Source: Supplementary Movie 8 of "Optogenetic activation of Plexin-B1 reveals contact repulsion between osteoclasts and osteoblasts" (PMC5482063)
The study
The authors ask how osteoclasts affect the migration of osteoblasts. They study Semaphorin 4D (Sema4D), a guidance protein made by osteoclasts, and its receptor Plexin-B1 on osteoblasts, using co-cultures, added ligand and a light-controlled receptor.

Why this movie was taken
Soluble ligand is hard to confine in the medium, so the authors tried silica beads, 5 µm in diameter, carrying immobilized Sema4D-Fc as local sources of ligand. Left panel: transmitted-light (DIC-like) view of cells and beads. Right panel: grey-scale fluorescence of the same field, taken to be fluorescently tagged Plexin-B1; the exact tag is not given in the available text. The cell type is not stated for this movie; it is probably the mouse osteoblastic line MC3T3-E1. The printed clock runs from -10:00 to 25:00, probably minutes:seconds, at about 1 min per frame; zero is presumably when the beads were added. A scale bar is drawn, but its length is not stated in the available text.

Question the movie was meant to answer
Does adding Sema4D-coated beads change the distribution of Plexin-B1 or the shape of the cell, and if so where and when?

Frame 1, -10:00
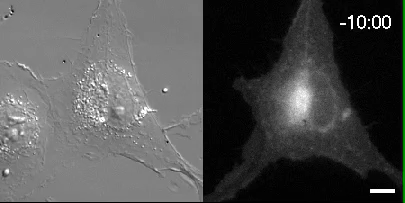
This cell, probably an MC3T3-E1 osteoblast, is at rest before any ligand bead is added, with Plexin-B1 spread over its surface and no obvious concentration at any edge. It is broad, flat and anchored by long tapering extensions, and its nucleus sits beside a crowd of refractile granules, probably vesicles and lipid droplets. The neighbouring cell gives almost no fluorescence, so the signal comes from tagged receptor expressed in this one cell.

Plexin-B1 is a transmembrane protein, made in the ER and delivered through the Golgi. The brightest pool, pressed against the nucleus, is probably receptor in the Golgi and nearby endosomes, and the faint nuclear rim fits ER and nuclear envelope. A small separate patch on the nucleus's other side matches a granule cluster, so it may be vesicular receptor or simply thicker cytoplasm. The dim signal reaching into the extensions fits plasma membrane, although cell thickness also affects brightness.

In other work, dimeric Sema4D clusters Plexin-B1, which activates RhoA through PDZ-RhoGEF and LARG and engages the receptor's own GAP domain, weakening adhesion and driving contraction. Immobilized Sema4D tests whether a point contact can gather receptor locally and reshape the cell there. This frame is the baseline.

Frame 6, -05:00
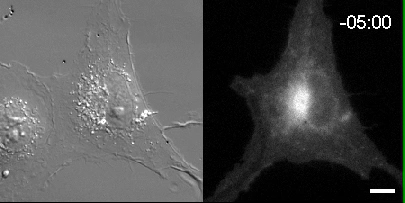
The osteoblast keeps its Plexin-B1 layout while its margin remodels slowly, which shows how much this cell moves without ligand. The receptor pool beside the nucleus and the small patch across from it stay in place, and no part of the edge gathers lasting signal. The nuclear rim is a little fainter by -05:00, but a slight focus change could explain that, so it is not evidence of receptor leaving the ER.

The flank between the upper extension and the short side protrusion gradually draws inward and becomes more concave, while the protrusion itself holds and reaches slightly farther out. This pattern fits membrane pulled between fixed adhesions by cortical actomyosin, with a little protrusion at the tip, though neither actin nor adhesions are labelled. Fine threads along the opposite side may be filopodia or retraction fibres. Since the edge already moves before beads arrive, a Sema4D response would have to be faster, larger or tied to a bead contact.

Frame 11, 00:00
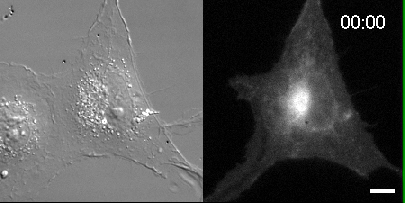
The osteoblast goes on reshaping itself without ligand: near the field edge its upper extension narrows from about 12 to 9 µm. Most of this comes between -02:00 and -01:00, chiefly as the flank facing the side protrusion draws in; the picture stamped 00:00 almost exactly repeats the -01:00 one, so the last minute is not independently seen. Cortical actomyosin is probably pulling the flank in where adhesion is weak, though slow withdrawal of the whole extension is possible because its end lies beyond the field edge. The side protrusion stays out with a ragged tip, so the narrowing is local.

Thin bright rims line both flanks of the narrowed extension, where transmitted light also shows ridges; thickened or folded membrane explains them better than receptor recruitment. The small patch persists, and the core of the probable Golgi pool is about a tenth brighter than at -10:00 while the diffuse signal is unchanged. Delivery of new receptor or a slight focus change could do this; ligand cannot, because no bead has arrived.

Since this extension was already narrowing, further thinning there would be weak evidence for Sema4D; receptor gathering at a bead would be stronger.

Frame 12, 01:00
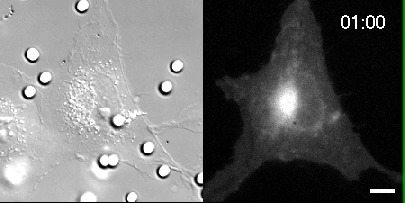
The Sema4D-coated beads have now reached the osteoblast, but Plexin-B1 has not clearly answered them yet. Beads are in focus over or beside this cell: one at the base of the side protrusion, one over the lower-right body, a touching pair at the concave lower margin, one over the nuclear region near the small receptor patch, and one along the lower-right extension. Blurred beads are still settling, so overlap does not prove contact with the membrane.

The bead at the protrusion's base overlies a trace of extra signal, barely above the cell's normal mottling, and the bead on the lower-right body has none. The probable Golgi pool stays beside the nucleus, and the small patch was there before any bead arrived. Ligand-bound receptor may still need time to diffuse in and cluster.

The side protrusion and concave margin keep their shapes, and the upper extension narrows no further. The neighbour shifts along with this cell by about 5 µm, so the displacement is stage movement, not migration. The two beads lying wholly over thin cytoplasm, at the protrusion's base and on the lower-right body, are the best places to watch for a local response.

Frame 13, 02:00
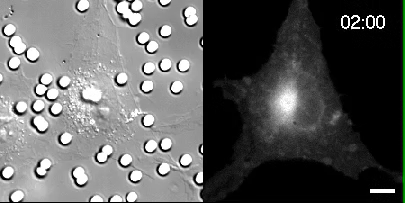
Plexin-B1 is probably gathering where Sema4D beads touch the osteoblast, the first sign of a local response. Receptor spots appear at the base of the side protrusion, in the lower cell body, along the concave margin and at the root of the lower-right extension, each lining up with a settled bead. Beads lying off the cell stay dark, so bead autofluorescence is unlikely.

Two of these beads, at the protrusion's base and on the lower-right body, lay at almost the same places at 01:00 with little or no extra signal, and within this minute both gain a clear spot. A delay after arrival fits receptors diffusing in the membrane and being trapped by immobilized ligand. Silica lensing should appear as soon as a bead rests on the cell, though a bead still sinking into place, a focus change or membrane bending around it could also give a delay. Persistence and strengthening would favour receptor capture.

Some early contacts were not firm: the bead near the nucleus is no longer there, and the pair at the lower margin has moved or been replaced. The probable Golgi pool holds, and no edge pulls in beside a bead, so any receptor gathering so far comes without visible contraction.

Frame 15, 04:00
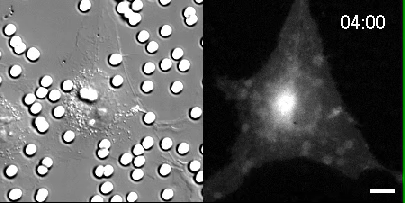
Plexin-B1 now very probably marks Sema4D bead contacts across the osteoblast, because receptor spots multiply as more beads land. A bead settles on the flank of the upper extension at 03:00, and a faint receptor spot lies there at once and is clearer by 04:00. Others appear under the bead group at the base of the side protrusion, near the concave margin and in the lower-right extension. The spots are bead-sized patches, while beads outside the cell stay dark. Such speed fits surface receptor diffusing a few micrometres and being trapped by immobilized ligand, with no need for new delivery from the Golgi. Lensing by silica remains possible, and the blurred nuclear rim shows that focus has shifted, which could make bead-level membrane easier to see.

Shape has not clearly followed: the concave margin holds beside its beads, and the slight further narrowing of the upper extension continues its earlier trend on the flank away from the new bead. Any receptor capture so far precedes visible contraction.

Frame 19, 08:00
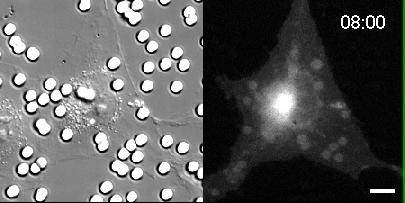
The osteoblast is holding Plexin-B1 at its Sema4D bead contacts: the receptor patches persist and sharpen into bead-sized discs. Their signal above the surrounding cytoplasm rises by about a quarter from 04:00, and the gain is slowing. Along the upper extension's flank and in the lower-right cluster, discs follow their beads as these shift, so the signal belongs to contacts rather than fixed folds. Slow filling fits receptor capture better than lensing by silica, which should not grow over minutes, although wrapping of membrane around a bead could. The probable Golgi pool remains brightest, suggesting that surface receptor supplies most of the patches.

Many beads on the upper, protrusion and right-hand sides of the cell creep about 2–3 µm inward, while bare-substrate beads stay within a few tenths of a micrometre. Receptor-bound beads may be coupled to rearward cortical actin flow. Two disc-bearing beads on the lower-left extension instead shift 2–3 µm sideways and outward, so having a disc does not by itself set the direction.

The side protrusion, steady until now, thins by about a third near its tip as its lower side withdraws next to beads. RhoA-driven contraction could cause this, but this flank was already remodelling beforehand, and other bead-bearing edges change little.

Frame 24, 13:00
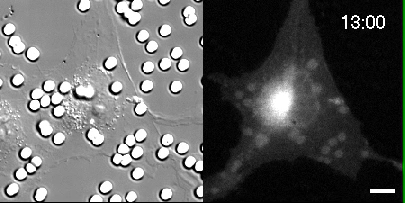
The osteoblast keeps Plexin-B1 at its Sema4D bead contacts and drags many of those beads inward. The pair below the nucleus moves 2–3 µm, most beads in the lower-right cluster 1–1.5 µm and those at the side protrusion's base up to about 1.3 µm, their receptor discs moving with them, while beads on bare substrate at the upper right barely shift. That supports coupling to rearward cortical actin flow more than loose rolling. Transport is not uniformly inward, however: a bead near the root of the lower-left extension moves about 3.5 µm away from the nucleus, and others along that extension 1–2 µm outward.

Within a minute, a bead beside the lower-right extension, apparently the same one that was dark off the cell, reaches that extension's root and gains a receptor disc. Signal therefore depends on cell contact, though lensing remains possible.

The side protrusion broadens from about 09:00 and its tip reaches roughly 4 µm farther by 13:00, so its earlier thinning was probably ordinary remodelling rather than lasting Sema4D-driven collapse. The notch beside the lower-right extension deepens slightly, but the cell as a whole does not contract.

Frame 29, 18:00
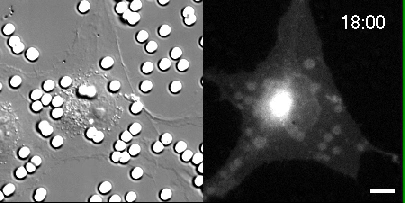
The osteoblast compacts its probable Golgi pool of Plexin-B1 while it keeps hauling beads toward its body on the lower-right side. The pool had an arm reaching along the nucleus toward the upper extension; most of that arm is gone by about 16:00, leaving a rounder mass. Pulling together of Golgi and endosomal membranes along microtubules would do this, but neither is labelled.

The lower-right cluster and the bead at the extension's root move inward by 1.5–3 µm with steady discs, while nearby bare-substrate beads barely shift. Beads alongside the thin extension move 2–3 µm even as their discs fade, so a bright disc is not required for transport; an untagged process or another adhesion may hold them. The extension, which ran to the field edge at 13:00, swings upward and by about 17:00 shows a bright end within view. Its distal adhesions probably let go under tension, but whether Sema4D signalling weakened them is unresolved.

The side protrusion keeps spreading and reaches the field edge by about 16:00. The upper extension does not narrow, and the discs do not brighten, suggesting that receptor capture is at a plateau. The right margin beside a disc-bearing bead draws in by about 1 µm, but the cell body does not collapse.

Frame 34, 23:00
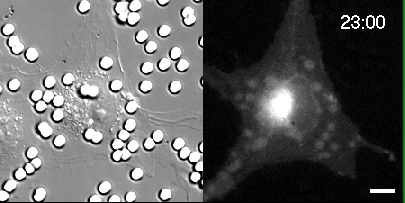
The osteoblast keeps carrying Plexin-B1-marked Sema4D beads toward its body, and beads that newly gain a receptor disc start to travel. The outer bead at the lower-right extension's root, dim and almost still until about 18:00, gains a disc from 19:00 and moves about 3.6 µm inward with its neighbour. Beside the lower-left extension, a dark bead is drawn about 3 µm onto the cell between 19:00 and 22:00 and lights up as it arrives. Speeds of 0.3–1 µm per minute are below those of polylysine beads riding actin flow in fibroblast lamellipodia, about 3 µm per minute [PMC5299216]; such beads also show that flow can carry cargo without a specific receptor.

The thin extension's tip retreats only 1–2 µm, so the root beads are not simply riding a shortening extension. Its tip probably still holds an adhesion.

The right margin near the small receptor patch withdraws about 1.7 µm together with a disc-bearing bead, and the strand attached there frays into fine threads without receptor signal, probably retraction fibres or an untagged neighbour's process. Local contraction at the bead is possible, but a pulling strand would also explain it.

The side protrusion broadens further along the field edge and the upper extension keeps its width, which argues against general collapse. The discs stay at their plateau.

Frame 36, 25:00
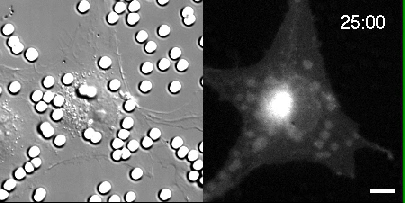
Plexin-B1 is still held at the Sema4D bead contacts as the recording ends, and the osteoblast is still transporting some of those beads. The pair at the lower-right extension's root and the bead just above its neighbouring cluster creep 1–1.5 µm inward, while the rest of that cluster hardly moves. A bead on the lower-left extension also moves toward the body. The thin extension's tip and the beads along it shift inward by similar small amounts, under 1 µm, so here flow and shortening cannot be told apart.

The upper extension keeps the width it has had since the first minutes after bead addition. A bead from the nearby pile drops onto its margin without gaining a receptor disc, so firm contact, perhaps with time to cluster, is probably needed.

Over 25 minutes, local receptor accumulation is the clearest response: it is well under way at 02:00, fills in by about 06:00–08:00 and then holds. Growth over minutes argues against lensing alone, but without control beads membrane wrapping or nonspecific adhesion is not excluded. Contraction is not convincingly tied to bead contacts: the side protrusion spread, the cell stayed spread, and only the right margin drew in beside a bead. RhoA activity was not measured, so weak local signalling remains possible.

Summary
Plexin-B1 is a membrane receptor that Sema4D clusters; in other work, it activates RhoA through PDZ-RhoGEF and LARG [PMC4138210], which drives contraction. Here one tagged cell, probably an MC3T3-E1 osteoblast, holds receptor in a bright pool beside the nucleus, probably Golgi and endosomes, and diffusely over its surface. Before beads arrive its upper extension already narrows, by about a quarter near the field edge. Beads reach it at 01:00 with at most a trace of extra receptor signal. Plexin-B1 spots appear beneath them at 02:00, multiply by 04:00 and level off as bead-sized discs by about 06:00–08:00, probably because ligand traps diffusing surface receptor. Through 25:00 many cell-associated beads creep inward, often at 0.3–0.7 µm per minute, while most bare-substrate beads barely move; some on the lower-left extension first move outward. The side protrusion thins by 08:00, then spreads from about 09:00 and reaches the field edge by about 16:00. The perinuclear pool loses its arm and rounds up between 13:00 and 18:00. The thin lower-right extension swings and withdraws, then nearly stalls, and the right margin draws in about 3 µm beside a bead. The cell stays spread.

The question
The movie answers partly. For receptor distribution the answer is probably yes: Plexin-B1 appears at bead contacts from about 02:00, clearly by 04:00, and remains at 25:00. Discs follow moving beads, off-cell beads stay dark, and two beads lying on the cell at 01:00 gained clear discs only a minute later. Growth over minutes argues against silica lensing alone, but membrane wrapping or nonspecific binding could make similar discs, and there are no uncoated or Fc-only beads for comparison.

For shape, no change is convincingly caused by the beads. The upper extension narrowed before 00:00 and kept its width after about 04:00, the side protrusion recovered, and bead-bearing edges did not consistently retract. The right margin withdrew with a disc-bearing bead from about 13:00 to 23:00, but a strand pulling there could explain it. The lower-right withdrawal could be ordinary remodelling. One cell cannot rule out weak local signalling.

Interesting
First, beads begin to travel as they gain a disc: one at the lower-right extension's root is nearly still until 18:00, then lights up and moves inward. Clustered Plexin-B1 may link to flowing actin, although integrins or nonspecific adhesion could do this too; polylysine beads also ride actin flow in fibroblasts [PMC5299216], and beads beside the thin extension moved while their discs faded. The movement is clear; the link is a guess. Track Fc-only and Sema4D beads with labelled actin, with and without myosin inhibition.

Second, receptor capture levels off within about five minutes without collapse. Ligand sites, mobile receptor or downstream RhoA signalling may be limiting, or contraction may need longer. Confidence is high for the plateau, low for the cause. Vary ligand density, photobleach discs and image a RhoA sensor.

Third, the perinuclear receptor pool brightens slowly, about a tenth in its core before any bead and further afterwards, and turns compact between 13:00 and 18:00. Golgi compaction, new receptor or receptor returning by endocytosis could contribute, as could focus, and the core saturates the display. Because brightening began before ligand, confidence in a Sema4D effect is low. Label Golgi and endosomes, pulse-label surface receptor and take z-stacks with bead-free controls.

